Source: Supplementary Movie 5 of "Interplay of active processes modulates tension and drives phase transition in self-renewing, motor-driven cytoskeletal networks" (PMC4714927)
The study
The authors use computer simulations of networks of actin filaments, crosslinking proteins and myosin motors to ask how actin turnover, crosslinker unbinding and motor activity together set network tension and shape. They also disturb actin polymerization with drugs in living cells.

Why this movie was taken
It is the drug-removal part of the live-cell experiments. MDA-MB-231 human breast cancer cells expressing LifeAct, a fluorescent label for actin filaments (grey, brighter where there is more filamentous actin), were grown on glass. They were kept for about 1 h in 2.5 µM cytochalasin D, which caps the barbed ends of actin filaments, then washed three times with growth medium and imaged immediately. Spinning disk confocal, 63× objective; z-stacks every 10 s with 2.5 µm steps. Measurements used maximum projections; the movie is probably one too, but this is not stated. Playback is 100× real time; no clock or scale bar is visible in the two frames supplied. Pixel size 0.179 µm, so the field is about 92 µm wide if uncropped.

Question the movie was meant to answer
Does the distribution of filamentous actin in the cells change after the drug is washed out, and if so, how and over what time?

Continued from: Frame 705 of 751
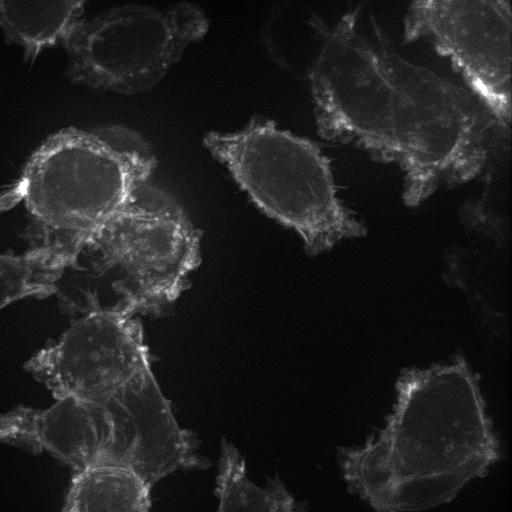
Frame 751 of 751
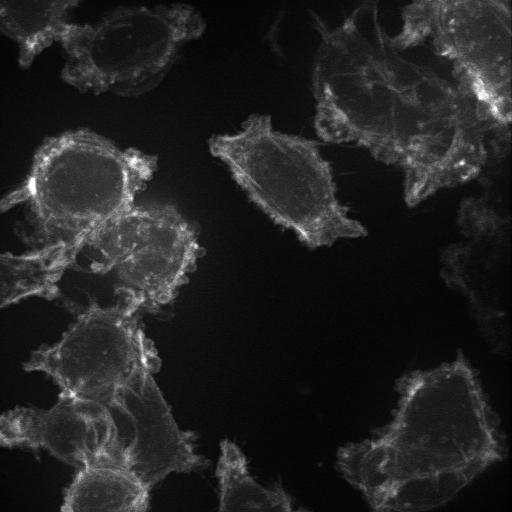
The cells end the movie still remodelling, with filamentous actin mainly in rims and fine bundles rather than the starting foci. Over these last 8 minutes or so, the large neighbour's central contact line breaks up as a mesh of fine, branching LifeAct lines spreads across its body, probably through polymerization and filament sliding, though surface ridges moving into the imaged depth would look similar. Fine streaks also lengthen inside the central cell, whose ends smooth into flatter, tapered lobes.

The faint cap above the rounded cluster disappears early, while the dome beside it shrinks gradually. The dome's slow loss fits a large bleb retracting, but its cell's right margin still throws out small blebs, so cortical failure continues. The upper-left cell's left focus moves in nearly 2 µm with the edge, still trailing a tether, as expected for actin gathered under tension.

Over about two hours the cells thus redistribute their filamentous actin. The area of very bright foci begins to fall at about 5 minutes, halves by about 12 and reaches roughly a tenth by about 26, then changes little, although single foci still come and go. Renewed turnover is the likely cause, although no untreated or drug-maintained cells are shown.

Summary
These cells carry a contractile actomyosin network that filament turnover must renew. Times assume one frame per 10 s stack. At the start, after cytochalasin had capped barbed ends, LifeAct marked dense foci at edges, tips and contacts, with little continuous cortex. For about 5 minutes the foci persisted while cells rounded, links broke and blebs formed. The field also slid by about 6 µm in the first 15 minutes, but the early distances given hold after allowing for this. From about 5–7 minutes foci loosened, and by 16 minutes several cells had rims, bundles and ruffled protrusions. Very bright focal area across the field halved by about 12 minutes, fell to a tenth by about 26 and then stayed low. Cells differed: the central cell and its large neighbour lost half within about 6 minutes, the upper-left cell only after about 22. Until 125 minutes foci and blebs still came and went, and the central gap never closed. The likely driver is renewed barbed-end growth, with myosin (not labelled) probably tightening and rearranging the filaments.

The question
Yes, filamentous actin changes distribution after washout: it shifts from bright compact foci to cortical rims, fine bundles and protrusions. Frames 1 and 35 show foci dominating, frame 97 mixed recovery, frame 329 mostly rims, and frame 751 rims and fine networks with few foci. Change begins at about 5–7 minutes and is largely complete, at the level of the brightest foci, by about 26 (frame 157); body foci in the lower-right cell last until about 39, and single foci sometimes return. Average signal over the cells falls only about a tenth, so bleaching does not explain the loss. The movie has no untreated or drug-maintained cells, so it cannot prove that drug removal caused the change. The companion movie of drug addition helps: other cells there go the opposite way, from rims and ruffles to bright foci, within minutes.

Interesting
1. The cells repair blebs within about 100 s by 11 minutes, yet some still bleb at 125 minutes. Blebs are thought to retract when a cortex reforms inside them (PMC4632591), so local actin assembly may recover before cortex–membrane attachment or pressure balance does. I am fairly sure of the blebbing, unsure of the cause. Membrane and ezrin markers, mild myosin inhibition and drug-maintained controls would test it.

2. The cells regain actin rims without clearly respreading: the labelled share of the field ends slightly smaller than it began (about 54% against 60%), and gaps stay open. Adhesions lost early may limit spreading. I am moderately sure of the pattern, less of the reason, because phototoxicity could contribute. Imaging paxillin, comparing substrates and reducing light would help.

3. Curved ridges across the pair below the rounded cluster seem to come and go from about 30 minutes on. Ridges on the separate large neighbour rise and fade nearly in step, so much of this is probably the imaged depth shifting across persistent upper-surface folds, not repeated assembly. The pair's ridges do end stronger than at 50 minutes, so some slow growth is possible. Finer z-steps with a membrane label and focus lock, then Arp2/3 or myosin inhibition, could separate these.

